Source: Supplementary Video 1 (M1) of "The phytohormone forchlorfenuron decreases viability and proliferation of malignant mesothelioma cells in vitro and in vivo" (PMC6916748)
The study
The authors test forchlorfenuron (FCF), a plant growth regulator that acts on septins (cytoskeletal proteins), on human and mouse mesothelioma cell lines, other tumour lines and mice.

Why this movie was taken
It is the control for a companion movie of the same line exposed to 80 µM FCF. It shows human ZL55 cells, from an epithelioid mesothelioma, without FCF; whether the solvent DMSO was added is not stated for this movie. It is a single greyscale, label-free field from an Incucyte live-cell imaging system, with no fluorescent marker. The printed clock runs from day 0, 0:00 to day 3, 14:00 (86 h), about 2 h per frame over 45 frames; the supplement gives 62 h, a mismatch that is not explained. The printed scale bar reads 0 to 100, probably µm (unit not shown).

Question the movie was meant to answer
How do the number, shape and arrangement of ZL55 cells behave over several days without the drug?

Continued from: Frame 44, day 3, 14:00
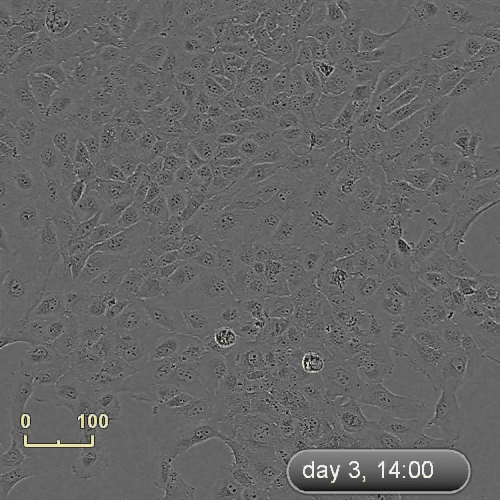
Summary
ZL55 cells grow as attached, motile epithelioid cells. Adhesion and actin protrusion probably spread them, actomyosin shortens them, and junctions that keep re-forming join them. At day 0, 0:00, roughly three dozen cells, some still compact, lay alone or in small groups. Most had flattened by 4:00, and many then crawled with long tails that later retracted. From the first hours, cells repeatedly rounded, became doublets and respread, usually within two to six hours; cytokinesis itself mostly fell between frames, but plate-like dark bars suggest metaphase (day 2, 10:00; day 3, 0:00, 4:00 and 8:00). Around day 1, 4:00, colonies met in a sheet about 350 µm long, which tore and rejoined through day 1. By day 2, 8:00 it spanned about 680 µm and ran out of the field. Later, small polygonal cells packed its interior while broader cells advanced at its edges. Rounded gaps opened at day 3, 6:00 and had largely sealed by 8:00 to 10:00. By 14:00 several hundred cells covered roughly nine tenths of the field, with bare bays remaining and division continuing.

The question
The movie answers the question clearly in direction and partly in amount. Without drug, ZL55 cells multiply (day 0, 10:00 to 14:00; day 3, 4:00 to 6:00), change from round or elongated single cells to flat polygons, and gather into a nearly continuous sheet. Estimated cover rises from about 12% at the start to 22% at day 1, 4:00, 42% at day 2, 8:00 and 90% at day 3, 14:00. On the printed clock, near-confluence comes at about 86 h; at 62 h only about half the field is covered. Contacts stay dynamic, as day 1, 6:00 to 12:00 and day 3, 6:00 to 10:00 show. A growth rate cannot be given: cells were not tracked, the field shifts by up to 65 µm between frames, and cells enter from outside. Two large shifts (day 1 and day 2, 18:00 to 20:00) also occur in the companion culture, so handling may have provoked the contraction seen then. One field, an uncertain solvent and an unexplained duration also limit the baseline. It says nothing about septins or FCF's effect; in other epithelial cells FCF still acts after septin 7 is removed [PMC7016606].

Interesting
Vesicle-filled round bodies recur, and some rise from or sink into flat cells (day 2, 18:00 to 20:00; day 3, 12:00). They could be vacuolated cells, cell-in-cell uptake or drifting dead cells, perhaps several of these. I am confident they recur, but not of their origin. Membrane and lysosome dyes, a death marker and confocal imaging every few minutes would separate these.

The sheet tears and reseals within about two hours (day 2, 4:00 to 6:00; day 3, 6:00 to 8:00). The repair is well supported; contraction as the cause is only probable, and one hole opened where a vesicle-rich cell had lain. Low-dose blebbistatin, laser cuts and labelled cadherin and actin could test it, and a septin reporter could show whether septins mark the taut rims.

Some divisions look like apoptosis, with bright bodies plus a fragment that later respread (day 1, 6:00 to 8:00; day 3, 0:00 to 2:00). Other dense bodies never respread, one pair for about twenty hours and one body for twelve, and are probably real cell death in the control. Persistence therefore separates the two better than shape, which alone could overcount death. A histone reporter with a caspase dye would check this.

